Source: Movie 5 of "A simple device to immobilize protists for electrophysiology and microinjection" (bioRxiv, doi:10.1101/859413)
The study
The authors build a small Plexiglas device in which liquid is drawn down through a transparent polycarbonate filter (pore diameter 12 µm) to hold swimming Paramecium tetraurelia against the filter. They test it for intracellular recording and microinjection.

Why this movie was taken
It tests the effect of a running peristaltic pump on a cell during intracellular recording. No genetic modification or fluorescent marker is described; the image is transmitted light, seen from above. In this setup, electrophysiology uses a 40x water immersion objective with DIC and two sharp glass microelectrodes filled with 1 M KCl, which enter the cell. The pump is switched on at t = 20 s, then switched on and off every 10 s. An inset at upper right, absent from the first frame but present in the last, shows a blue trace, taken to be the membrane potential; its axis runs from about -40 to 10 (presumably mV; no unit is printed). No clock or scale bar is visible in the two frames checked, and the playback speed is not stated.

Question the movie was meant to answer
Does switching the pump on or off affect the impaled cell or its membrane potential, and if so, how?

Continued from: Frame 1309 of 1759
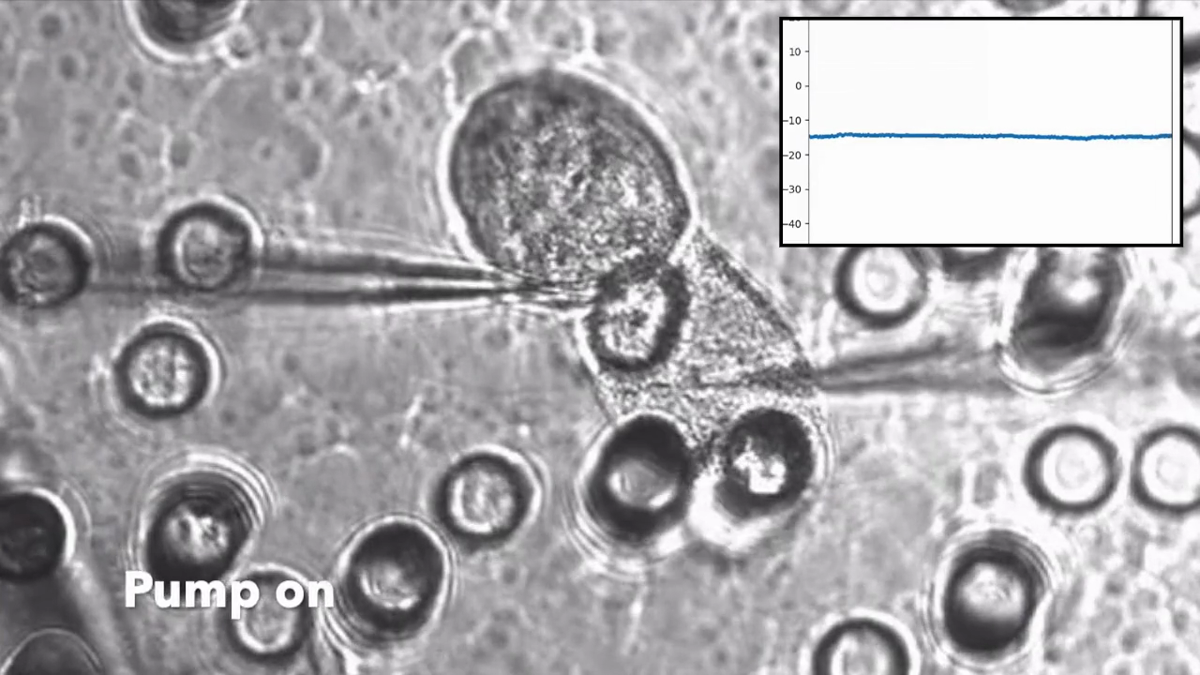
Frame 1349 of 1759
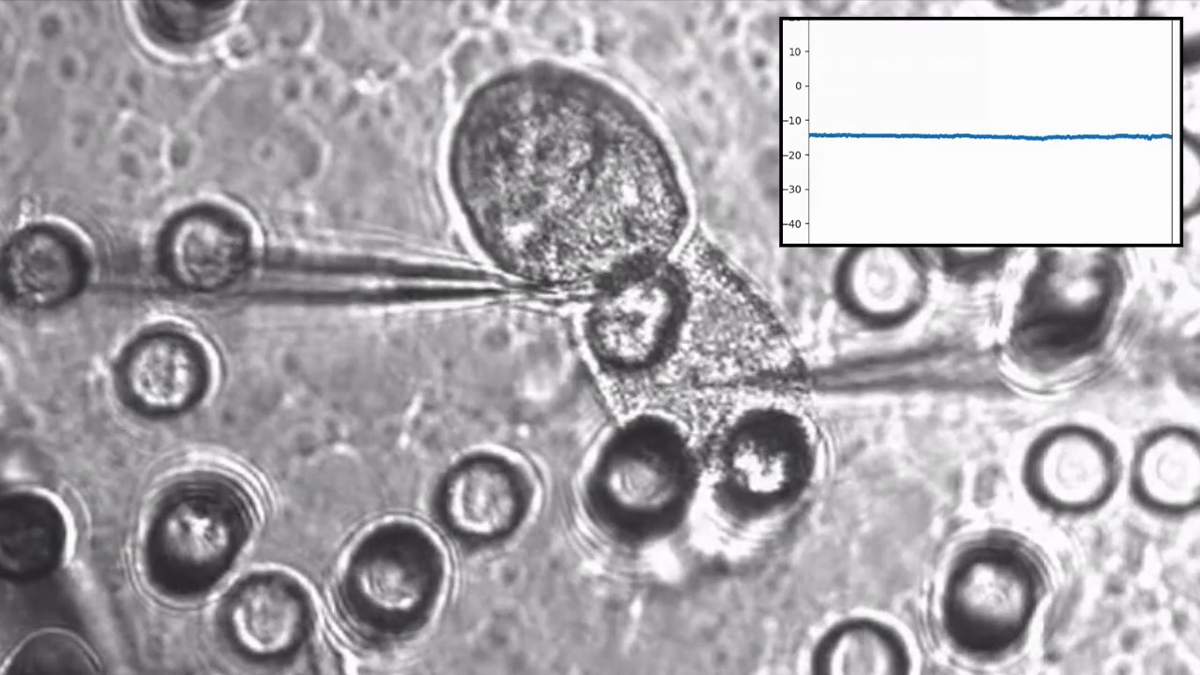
The impaled cell completes its quick yielding and then follows the pump's beat in the third pumping period, again with no large electrical response. Within about half a second the upper lobe has pushed out and the lower lobe has drawn in along the right electrode; both then ease back slightly and push further with the next pulse. The bright margin below the two nearest pores broadens. This stepwise course matches the second pump-on and fits a pulsating suction, with viscoelastic yielding possibly adding to it.

The membrane potential stays near −14.5 to −15 mV, with no Ca²⁺ action potential. The newest trace becomes slightly ragged, with a downward blip of about 1 mV or less, roughly a second after the last frame. Renewed roughness during pumping favours vibration or electrical pickup, although a brief K⁺ current could look similar.

The probable contractile vacuole begins to refill while suction is acting: a small bright patch appears beside the left electrode's entry, about 4 s after the last emptying, and grows. Granules elsewhere in the upper lobe regroup into coarser patches as streaming continues.

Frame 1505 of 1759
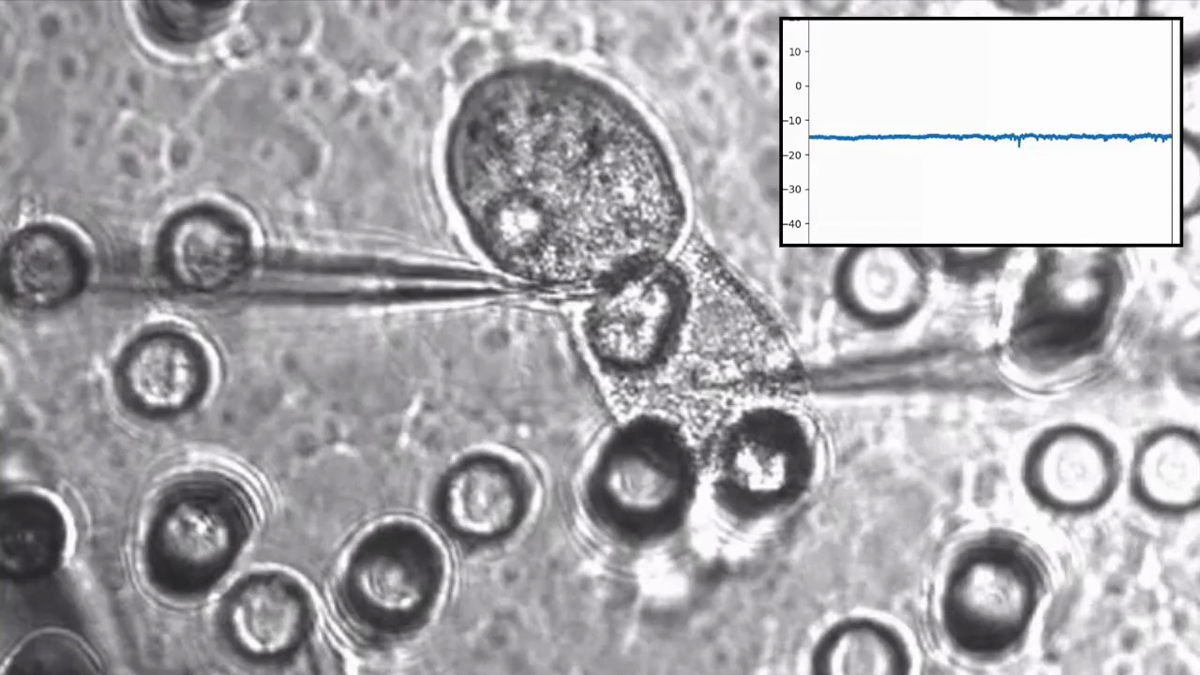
The impaled cell keeps filling its probable contractile vacuole under suction, confirming that pumping does not stop osmotic water collection. The small bright patch beside the left electrode's entry, at the same site as before, enlarges into a round body with a dark rim by the end. If the 11–13 s rhythm holds, the next emptying is due in about 2 s.

The pump continues to flex the cell. About four times, every 1.5 s, the upper lobe pushes out and eases back by a few tenths of a micrometre while the lower lobe draws in and relaxes, with little further net change. The upper lobe also goes on creeping sideways, toward its left flank, as it did with the pump off, so this slow shift is not simply a response to suction.

Membrane potential stays near −14.5 to −15 mV, with no Ca²⁺ action potential. Counting back along the trace, the line turns from smooth to ragged after the third switch-on, with a few brief downward blips, the largest about 2 mV. That timing favours pump vibration or pickup, but the blips do not come with every pulse, and their one-sidedness keeps brief K⁺ currents possible. The mean barely moves.

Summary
A *Paramecium* held on the filter and impaled by two electrodes keeps a negative membrane potential, set in other work largely by K⁺ conductance. Touch can open Ca²⁺ or K⁺ channels and change swimming, so suction is a potential stimulus. Times assume labels about 10 s apart, about 25 frames/s; the first switch-on then falls near 12 s rather than the stated 20 s, so the clip probably starts late.

The cell rested near −16 mV before pumping. At each switch-on (movement from about 12, 31 and 52 s), its upper lobe moved outward and its lower lobe withdrew beside the right electrode, by under 1 µm if the pores are 12 µm wide. While the pump ran, both lobes then moved out and back about every 1.5 s, the pulsation of the peristaltic pump. The beat stopped and the cell relaxed at both switch-offs (about 22 and 42 s). The waist hardly moved, so this is mainly deformation. Separately, the upper lobe crept sideways by 2–3 µm over the movie, with the pump on or off. Voltage drifted between about −16.5 and −14 mV without a Ca²⁺ action potential. A probable contractile vacuole emptied five times, and granules kept streaming. The recording ends at about 60 s, still in the third pumping period; only credits follow.

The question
For this cell, pump switching and each pump stroke visibly move and deform it, but produce no large electrical response. The shape change appears at 309, 785–833 and 1305–1349, pulses through 389–545, 833–1021 and 1349–1505, and relaxes at 545 and 1049–1125. Across the switches voltage stays within about 0.5 mV of its slow drift, with no sign of seal failure and no voltage swing locked to the pulses above roughly 0.1 mV. Both switch-offs were followed by a rise of 0.3–0.5 mV, but switch-on had no consistent opposite effect and drift is as large. Pumping roughens the trace slightly, with a few downward blips up to about 2 mV. The thick-to-thin step recorded before the clip probably marks a change of reading electrode, as in the study's impalement movie. One cell was tested. Its baseline is on the depolarized side but within the range reported for cells held this way, −25 ± 11 mV [PMC9946239]. Excitability was never demonstrated, and ciliary beating is unresolved.

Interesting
1. Vacuole rhythm. A bright body emptied at one site at about 1, 12, 24, 36 and 49 s, regrowing after each loss; the intervals lengthened slightly from 11 to 13 s. Four emptyings fell away from any switch and one coincided with the first pump-on. Osmoregulation probably runs independently of suction. I am fairly confident that it is a contractile vacuole, less so that the slowing is real. Test: image the pore in focus and vary bath osmolarity and flow.

2. Rhythmic strain without a receptor potential. The cell is flexed about 17 times, yet voltage barely changes. Opposing anterior and posterior currents may cancel, the strain may be too small or slow, or electrode leak may shunt the response. I cannot choose between these. Test: measure input resistance, inject current to check for Ca²⁺ action potentials, then touch each end with a probe.

3. One-sided blips. The clearest brief deflections, only three, were all downward and all during pumping. They did not come with every pulse, which weakens simple pickup from the pump rollers; short K⁺ currents or electrode movement are possible. Low confidence. Test: record with the electrode just outside the cell, compare blips with the pump-roller phase, and add a K⁺ channel blocker.

